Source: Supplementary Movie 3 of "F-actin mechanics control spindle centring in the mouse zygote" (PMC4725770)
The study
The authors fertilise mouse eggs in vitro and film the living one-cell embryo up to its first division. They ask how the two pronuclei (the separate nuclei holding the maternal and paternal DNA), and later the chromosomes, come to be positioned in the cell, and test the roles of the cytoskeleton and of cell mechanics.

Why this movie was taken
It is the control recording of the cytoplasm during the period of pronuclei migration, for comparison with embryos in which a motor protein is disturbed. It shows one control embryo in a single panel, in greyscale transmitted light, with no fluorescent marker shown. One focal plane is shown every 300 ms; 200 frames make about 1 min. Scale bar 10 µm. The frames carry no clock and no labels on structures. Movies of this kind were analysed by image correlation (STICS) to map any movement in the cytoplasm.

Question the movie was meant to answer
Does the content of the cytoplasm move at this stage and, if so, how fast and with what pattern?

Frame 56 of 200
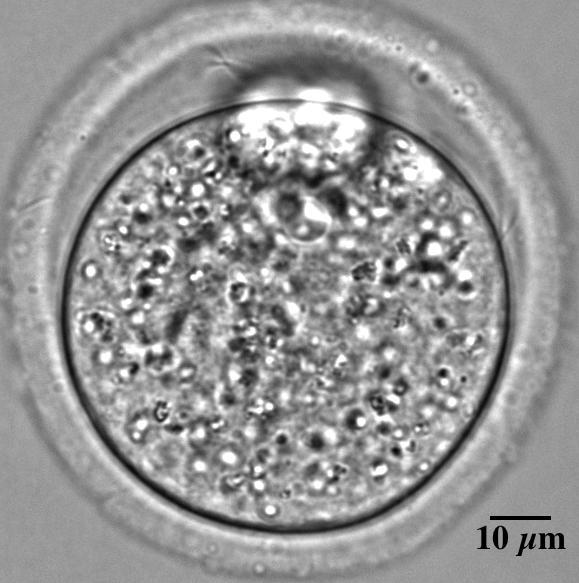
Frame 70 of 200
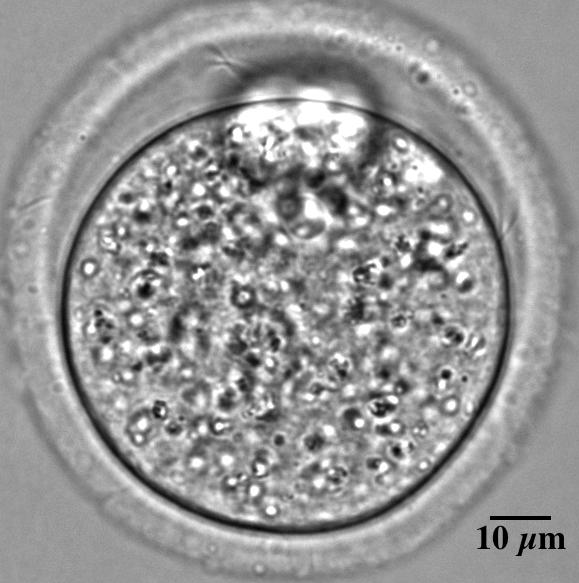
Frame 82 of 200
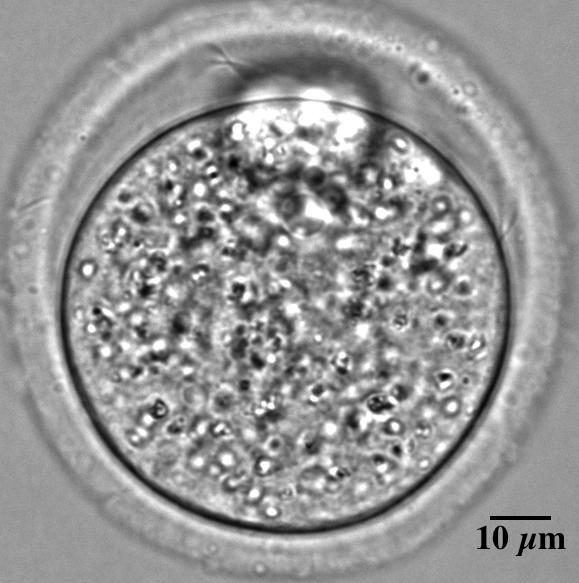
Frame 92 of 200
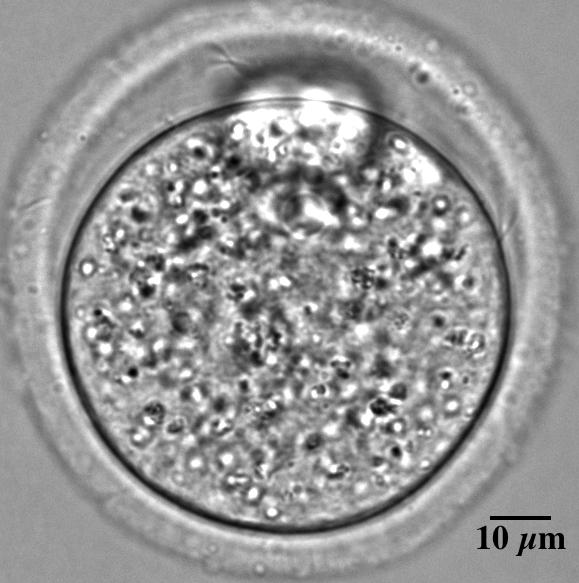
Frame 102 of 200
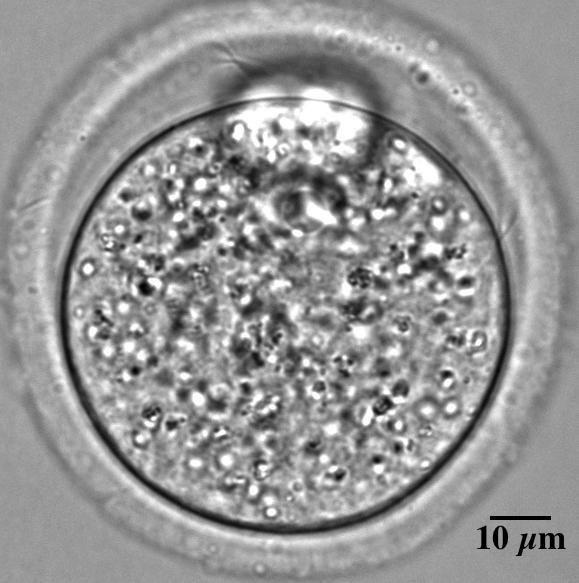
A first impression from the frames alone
Round body slides outward past its neighbours, against the expected direction of pronuclear migration. Frames: the outline moves about 2 µm toward the polar body, mostly in one sustained run, then returns only about 0.5 µm. The bright wedge and the left dark body, which seem to lie within or against it, move much less. Known: pronuclear migration in mouse is far slower (0.4 µm/min or less, cited in the notes) and inward. Inference: most granules here move like a random walk, so a large body drifting one way for about 20 s stands out. It could be a vacuole or pronucleus pushed by the mesh, a short motor-driven run, or a curved surface crossing the focal plane so that its rim only appears to slide.

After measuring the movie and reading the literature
Round body glides outward in mouse zygote
In one mouse zygote, one clear round body about 7.5 µm wide slid about 2 µm toward the polar body in 22 s while the objects followed around it moved about 1.2 µm or less, but its identity, its depth and what moved it were not tested.

What was not tested comes first. There is no z-stack, no label on the body, no second control movie and no matched drug series. The cause and identity are therefore open, and everything below concerns one body in one zygote.

Beneath the probable polar body lies a clear, thin-rimmed disc about 7.5 µm wide. Between frames 56 and 131 it slides outward by 2.0-2.1 µm in 22.5 s, 5.3-5.6 µm/min on average. Fits run forward and backward agree to 0.24 px. The two opposite rims travel together and their separation hardly changes. The polar body and cell edge shift 1-2 px the same way, so up to about 0.35 µm may be shared drift.

The surroundings are not still. Three of six followed neighbours, including the bright wedge and right dark body, moved about 0.5 µm or less; three moved 1.0-1.2 µm, in different directions. The left dark body went with the ring. No common flow in the annulus around it was found. A bright dot that seems to lie inside is reached by the lower rim, which suggests overlap at different depths.

Is it more than jitter? The squared displacement of this single track grows with an exponent near 1.8, while pooled granules spread almost linearly. But 15 of 759 granule windows went 1.8 µm or more, and in another sampling 1 of 536 tracks was both as far and as straight. The window was chosen after looking, and a large ring is tracked with less noise than a granule. A rare chance excursion in stirred cytoplasm remains the more likely reading; a sustained drive is possible.

The same run was not seen in 0 of 3 large bodies elsewhere: a ring in the Myosin-Vb tail movie and two pronuclei in Movie 2. The Myosin-Vb tail embryo is quieter throughout, so it says nothing specific about this body.

The pronuclear comparison does not hold up. Nothing marks the body as a pronucleus, and published migration is an average over minutes to hours. A vacuole-like inclusion is simpler, though unproven. Rim contrast dips during the slide, so some change of depth is likely, and an optical contribution cannot be excluded.

The source paper reports disorganised flow up to 2 µm/min; its text passages and Fig. 2 do not single out this body. The nearest known work tracks large oil droplets stirred by actin in oocytes. What remains new is one straighter, outward excursion of an endogenous body. The observation is confirmed; its meaning is modest.

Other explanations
1. Chance excursion rather than sustained drive: about 60%, included in the 80% above. For: one track, window chosen afterwards, 2% of granule windows go as far, 1 of 536 as far and straight. Against: exponent about 1.8, and large bodies should diffuse less.
2. Optical effect (curved surface crossing focus, or tilted light shifting a defocused image): about 10%. For: fit score 5.9 at frame 25, 2.5 at 73, 3.9 at 97, so depth probably changes; the ring looks transparent over the dot. Against: both rims move 11 px together and the wedge over it does not. Not excluded without a z-stack.
3. Debris or polar-body fragment outside the cell: about 5%. For: transparent gliding. Against (geometry, inference): about 13 µm in from the edge the cell surface is far from the plane in which the cell edge is sharp, yet the rim is crisp.
4. Pronucleus: about 5%. Against: averaged pronuclear migration is 0.38 µm/min or less; 2 of 2 pronuclei in Movie 2 move at most 0.18 µm in 22.6 s. No DNA marker, so a small early pronucleus is not excluded.
Stage drift is too small to explain it.

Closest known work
NEAREST: PMC7054987 (opened in passages): injected oil droplets (5-30 µm) in mouse oocytes move by actin-dependent active diffusion, linear MSD, biased to the centre and not to the cortex. Same: large round object agitated by cytoplasm. Differs: oocyte stages, passive droplets, many tracked. Left as new: one endogenous body of 7.5 µm in a zygote with one outward, straighter 22-s excursion.
PMC4725770 (opened, source): flow up to 2 µm/min, actin foci 10.55 µm/min, beads 18.2 µm/min; nothing found on such a body.
PMC7864974 (opened in passages): inward pronuclear migration, 0.38 µm/min at most on average.
PMC11913445 (opened in passages): endolysosomal assemblies of 7-8 µm in eggs, still present at the pronuclear stage but just beneath the membrane, whereas this ring's edge lies roughly 9 µm inside; a size match only.
PMC9424315 (opened in passages): cytoplasmic kicks agitate the oocyte nucleus.
PMC8713988 (search abstract only): vortices during division.

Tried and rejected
Wide-search circle fits jump to other objects after about frame 135; single-rim tracking fails after 160; so the return was not used.
Entrainment: features 12-30 px from the centre move up 0.35 ± 0.12 µm, but those windows contain the ring; at 38-50 px the mean is 0.00 ± 0.19 µm and the velocity correlation is -0.33.
First threshold segmentation of Movie 2 pronuclei failed; replaced by an edge fit.
Movie 5 ring: only its upper arc was fitted, scale assumed from Movie 3, registration imperfect; at most 0.87 µm in 22.5 s uncorrected, net 8-9 px in 45 s of which neighbours share about 3 px. Granules there also move less (median 0.34 against 0.82 µm), so this is a whole-embryo difference and not specific to the body.
My first draft said neighbours mostly stayed put and that no granule was as straight; checks together do not support either wording, and both were narrowed.

